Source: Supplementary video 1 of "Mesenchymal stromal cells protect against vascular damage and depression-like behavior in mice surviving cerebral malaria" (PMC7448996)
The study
The authors infect male C57BL/6 mice with Plasmodium berghei ANKA, a model of cerebral malaria, give the antimalarial chloroquine from day 6, and test what one intravenous dose of mesenchymal stromal cells (MSCs) does to brain vessels and behaviour, compared with saline.

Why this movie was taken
It is the infected, chloroquine plus saline example (no MSCs), to set beside an uninfected control and an MSC-treated mouse. The brain surface of an anaesthetised mouse is filmed through a cranial window 7 days after infection, by epi-fluorescence intravital microscopy (20x water immersion objective). Leukocytes are labelled with rhodamine 6G and should appear bright in this single greyscale panel; FITC-dextran was also injected to show the vessels, but the file does not say which channel is shown. The paper analyses cerebral post-capillary venules, scoring rolling and adherent leukocytes over 1 min. Scale bar 100 µm. Frame interval and total duration are not stated.

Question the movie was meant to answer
How do leukocytes behave in the brain venules of an infected mouse given chloroquine and saline, and what is blood flow like there?

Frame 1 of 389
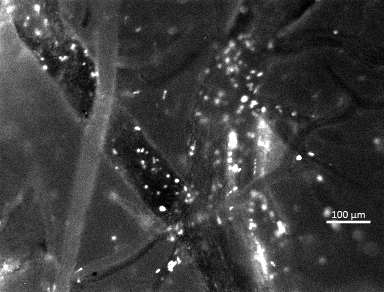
The brain's surface venules drain blood from the cortical capillaries, and their endothelium is where leukocytes are normally captured during inflammation. In a healthy brain this lining displays little P-selectin, ICAM-1 or VCAM-1, so few cells roll or stick. In *P. berghei* ANKA infection, other work shows that parasite products and cytokines activate it; leukocytes then tether, arrest on integrins and can hinder flow. Chloroquine kills parasites, but the vessel lining need not recover at once. This mouse, given no MSCs, tests how much adhesion and flow disturbance remains.

Leukocytes are already abundant on day 7. Rhodamine 6G-labelled cells dot the wide, dark venule, several along its edges as expected for wall contact, and they crowd into clusters and rows around the neighbouring vessel convergence. The dark lumen probably reflects packed red cells absorbing light, and argues that this is the rhodamine channel rather than FITC-dextran in plasma. A straight, evenly grey vessel crosses the venule almost free of leukocytes; it is probably an arteriole, where faster flow and a less adhesive lining discourage capture. Some bright patches may be perivascular or meningeal cells. One frame cannot separate adherent, rolling and freely carried cells, or show whether blood is moving.

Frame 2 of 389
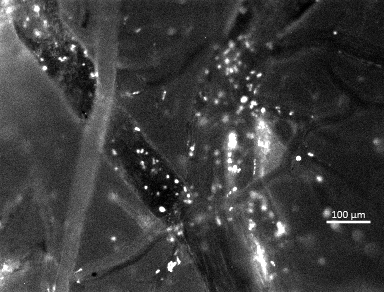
The dark venule keeps its leukocytes in place, and apparently its blood as well. Its labelled cells hold their spacing, including those that seem to lie mid-lumen, but so does the fine grain between them, which is probably packed red cells. Moving blood would scramble that grain. Stagnant or very slow blood therefore explains the stillness here at least as well as integrin-mediated arrest, and stillness alone cannot prove adhesion in this vessel. The rows and clumps at the convergence also persist.

Flow has not stopped everywhere. In the trunk leaving the convergence, the grain changes to lengthwise streaks, as expected of red-cell columns moving during the exposure. A faint bright streak appears in a side vessel, probably a fast-moving leukocyte or platelets, which rhodamine 6G also labels. In a thinner side vessel, the outermost leukocyte of a short line shifts about 7 µm toward the convergence, which may be rolling.

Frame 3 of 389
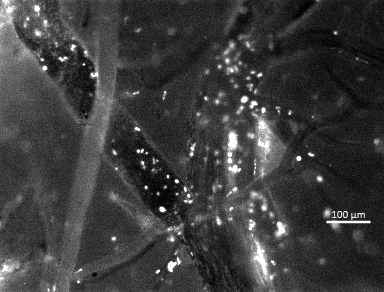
Blood is moving through the convergence itself, past leukocytes that its walls continue to hold. Fine lengthwise streaks, seen earlier in the trunk, now also run along the near side of the convergence and are coarser in the trunk, as expected when red-cell columns with plasma gaps pass during an exposure. The clumps and rows of leukocytes beside or over these streaks keep their positions. Persistence under visible flow favours adhesion there over stagnation, although cells outside the vessel would also stay put.

The outer leukocyte in the short line advances again, about 9 µm toward the convergence over two steps, while its inner neighbour stays near its place. Two moves in the same direction favour slow rolling over wobbling on fixed attachments. In the side vessel the bright streak now lies nearer the convergence, consistent with fast passage of a labelled cell or platelets. The dark venule contrasts with all this: neither its leukocytes nor the grain between them has moved, so blood there looks stagnant.

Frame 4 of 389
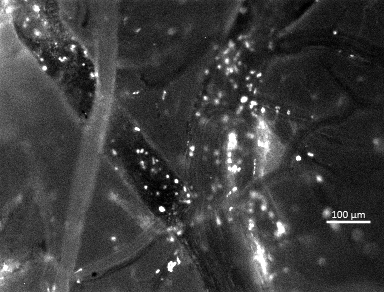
Most leukocytes remain held while the blood pattern beside them keeps changing, which strengthens the case for adhesion at the convergence. On its near side the coarse dark streaks give way to finer, more even ones, and the trunk's streaking also smooths, as expected when a different set of red-cell columns passes. Flow may also have sped up or slowed, but texture alone cannot say. Beside a stationary leukocyte pair at the convergence edge, a faint elongated signal disappears, probably a labelled cell or platelet carried past or briefly tethered. The side vessel again shows its bright streak at a new position, closer to the convergence, so transit continues there.

Most labelled cells shift together by a micrometre or two, probably as the brain moves with breathing or pulse. The outer leukocyte in the short line moves beyond this, and has now gained about 12 µm on its fixed neighbour since the start, which fits stop-start rolling. In the dark venule, the leukocytes and the grain between them keep the same pattern, so trapping in stagnant blood is as likely as adhesion.

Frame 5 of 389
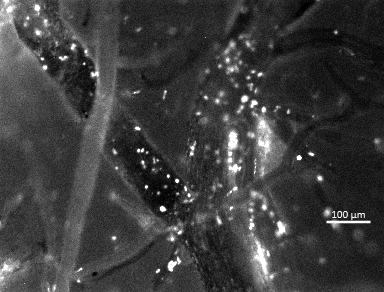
Blood keeps passing the held leukocytes, and small labelled bodies now travel with it along the convergence edge. Beside the stationary leukocyte pair there, several short streaks appear, aligned with the vessel, where one faint signal was lost a frame earlier. The pair itself stays put, so these are probably platelets or leukocytes carried past it, blurred by their speed; brief tethering or a stretched membrane strand is also possible. The near side of the convergence and the trunk regain coarse dark streaks, which suggests varying red-cell packing or speed rather than a lasting change in flow.

In the short line, the inner leukocyte doublet changes outline while the outer cell pauses after its earlier advance, as a rolling cell does when new bonds briefly hold it. The side vessel's streak has faded to a faint curved trace. Where the dark venule joins the trunk, one elongated signal tilts, perhaps pulled by blood sweeping past the mouth. Inside the venule, leukocytes and grain still keep one fixed pattern, so stagnation there remains the simplest reading.

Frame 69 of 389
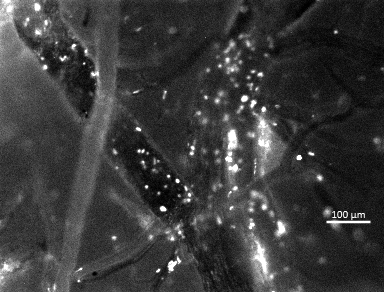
Two leukocyte behaviours now separate clearly: many cells stay fixed, while others roll. At the convergence the large clumps and the curved row hold their places beside moving blood, which fits integrin-mediated arrest. In the thin side vessel, by contrast, the short line has largely emptied. Its outer cell advanced at about 3 µm per frame, several more followed, and labelled bodies then moved along the main vessel's wall at 2–3 µm per frame, away from the trunk. Blood therefore leaves this main vessel in two directions.

Fixed attachments also change. In the row below the bright clump at the convergence, one position has become larger and brighter, suggesting a new cell arrested there or a neighbour shifted against it. Where the dark venule meets the trunk, elongated signals have given way to a few compact cells.

Inside the dark venule, both cells and lumen grain have kept the same pattern throughout. Its blood is almost stationary, so its leukocytes may be trapped as well as adherent.

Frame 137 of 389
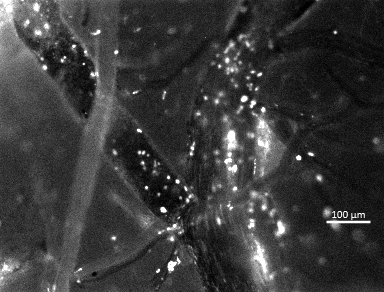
Arrested leukocytes are still the rule at the convergence, while rolling and new attachments continue around them. The thin side vessel has lost its short line; only the bright cell at its mouth remains, and a few labelled bodies roll onward along the main vessel's wall at 1–2 µm per frame. Two new labelled cells sit at opposite edges of the probable arteriole, one from about frame 87 and one from about frame 130. They may be attached to its wall, which would be unusual, or lie in overlying meningeal tissue.

Where the dark venule meets the trunk, compact cells have become a crooked row extending into the side vessel's mouth. The row keeps changing outline, so some cells are probably loosely tethered and tugged by local flow. Near frame 120 a labelled body also rolls across this mouth at about 2 µm per frame. Within the convergence, a single signal has become a small lasting group, perhaps through capture of another leukocyte or of platelets.

Blood passes these cells in the convergence, trunk and thin side vessels. Upstream of its mouth, the dark venule's cells and grain remain fixed, as stagnant blood predicts.

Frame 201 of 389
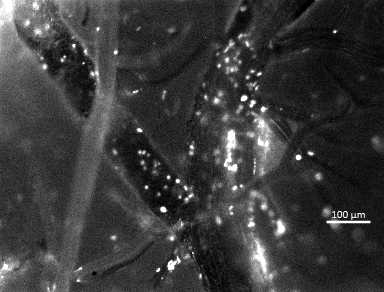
The main convergence clumps stay arrested, while weaker attachments at the junctions give way. Around frames 145–160 the crooked row at the mouth of the side vessel breaks up: labelled bodies slip off and roll along the trunk's near wall at roughly 2–3 µm per frame, pausing on the way. This supports the idea of loose tethering, with bonds failing under local shear, and leaves a compact cell and faint strands behind. The side vessel's remaining cell stays put beside the passing blood.

New contacts also form. A second labelled cell now sits beside a long-held one in the lower convergence, a place where other bodies have paused before, while the small group below has become a compact pair. At the probable arteriole, one of the two recent cells has shrunk from an elongated signal to a small spot slightly displaced along the edge, so it was less stable than I suggested.

Dark streaks in the trunk and brief bright ones in thin vessels show that blood still passes these cells. In the dark venule, cells and lumen grain keep the same arrangement, so its blood remains stagnant and its leukocytes could be trapped.

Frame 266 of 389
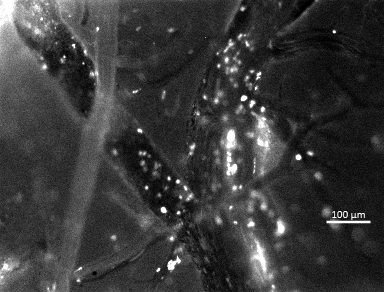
Most convergence leukocytes stay arrested, but several events show how cells leave and are replaced. In the lower convergence, the recent second cell had gone by frame 222 and another took its place near frame 260, so that site captures cells only briefly. Below, the compact pair split near frame 256–260: one cell stays, and the other is rolling downstream at about 2 µm per frame, now some 30 µm away. At the foot of the brightest convergence clump, cells have realigned into a straighter row, probably by short crawling or slipping. At the probable arteriole, the round cell left near frame 220; the one that had shrunk remains.

A leukocyte also broke free from the dark venule's downstream edge near frame 253 and is rolling across its mouth toward the trunk, probably driven by blood sweeping past from the main vessel. The venule's interior still shows fixed cells and fixed grain. Only its far stretch moves, with material creeping forward by less than 1 µm per frame and then stalling, as expected behind a blocked or nearly static column. Coarser dark streaks in the trunk and along the convergence show blood still passing there.

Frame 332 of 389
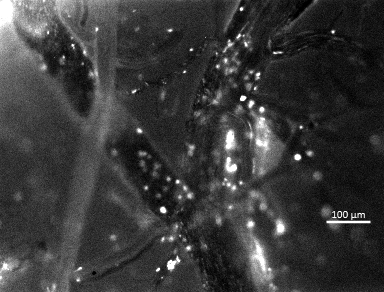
Blood flow now slows in the tributaries, and in one it reverses. The small vessel feeding the main vessel carried blood too fast to follow, then about 20 µm per frame near frame 305 and about 5 by now, so its dark thread breaks into separate bright bodies. In the upper side vessel, flow falls to about 20 µm per frame. In a thin vessel near the bright pair, blood moved away from the convergence, stalled near frame 315 and has begun to return. A local or general fall in driving pressure could do this; the movie does not show which.

Adhesion continues. In the lower-left side vessel, a leukocyte raced in around frame 267, braked abruptly, rolled about 30 µm and stopped by frame 285, a complete capture. The cell released from the compact pair rolled out of view, while the one crossing the dark venule's mouth reached the trunk wall and paused. The row joining the bright clumps has lost its middle cells, and one cell crept about 30 µm from the lower clump into a small cluster below. A labelled doublet drifted against a fixed beaded strand, swung there and left. The dark venule remains fixed.

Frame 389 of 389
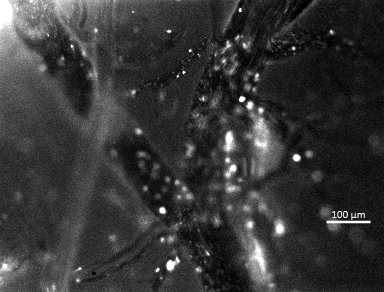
Firm leukocyte arrest persists to the end, while blood in several vessels slows further. The dotted small vessel is still moving, but its labelled bodies creep, falling from about 4 to 1 µm per frame. The upper side vessel slows from about 14 to 9 µm per frame, turning its streaks into grains, and the trunk's centre now moves at only about 10 µm per frame. The vessel near the bright pair keeps its reversed direction, toward the convergence, so the body seen there earlier was carried off rather than captured. Lower driving pressure or obstruction outside the field could explain this. Focus drift adds blur but cannot slow moving tracks.

The dark venule's cells and the three bright cells at the convergence edge keep their arrangement, as does the leukocyte recently captured in the lower-left side vessel. In the central convergence, the hooked clump has opened into a chain of distinct cells, and the small bodies below have merged into a compact group. The cell paused on the trunk wall moved on near frame 375. The beaded strand remains, blurred by focus. One mouse cannot show what MSCs would change.

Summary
In inflamed brain venules, activated endothelium captures leukocytes from passing blood; other work links their arrest to ICAM-1 and VCAM-1. Rhodamine 6G-labelled leukocytes are abundant from frame 1, but they sit in two different settings. In the main vessel, where side vessels converge, clumps and single cells stay fixed beside moving blood, as adhesion predicts. In the dark venule, cells and the grain of packed red cells keep one pattern almost throughout, so blood there is nearly stationary and its leukocytes may be trapped as well as adherent. Blood sweeping past its mouth probably comes from the main vessel, not from within it.

Weaker attachments turn over at the junctions. Cells roll out of a thin side vessel in frames 1–60, a held row breaks up near frames 145–160, and cells leave the dark venule's edge from frame 253. The main vessel drains two ways, toward the trunk and toward its opposite end. From about frame 300, blood slows in the tributaries, and in one it reverses.

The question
Largely answered for this mouse. Most visible leukocytes stay put, although some may be extravascular or trapped. Rolling is also common, typically 2–3 µm per frame: along the thin side vessel, the main vessel's wall, the dark venule's mouth and the trunk. One complete capture is seen near frames 265–285, when a fast cell brakes, rolls about 30 µm and stops.

Flow is very uneven. The dark venule is essentially stagnant, while early flow in the upper side vessel is too fast to follow. By the end one small tributary has fallen from over 20 to about 1 µm per frame, and the upper side vessel to about 9. In other work on this infection, arrested leukocytes cut the flowing cross-section of cortical venules nearly by half, without complete occlusion (PMC4256476); a stagnant surface venule goes further, but this movie does not show what stopped it. Without a frame interval, neither true velocity nor one-minute counts can be obtained, and control and MSC comparisons need the other movies.

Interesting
The dark venule's stasis raises the question of cause. Leukocyte plugging, a clot, low pressure or window preparation could each do it; I am confident of the stasis, not of the cause. Imaging upstream and downstream, with platelet (CD41), fibrin and plasma labels, would help separate them.

The late slowing and reversal affect several tributaries together, which suggests falling driving pressure or obstruction outside the field rather than leukocytes arriving locally. Recording blood pressure and intracranial pressure with line-scan velocity would test this.

A labelled body leaves the side-vessel clump near frame 212 and moves about 30 µm toward the junction by frame 289, the direction of flow there, pausing around frames 236–265. Intravascular crawling or stop-and-go rolling is plausible. Lineage labels and LFA-1 or Mac-1 blockade would distinguish them.

A labelled doublet swings at the end of a fixed beaded strand in frames 328–331 and then leaves. Platelet strings or membrane tethers are possible; confidence is low. CD41 and von Willebrand factor labels could tell.

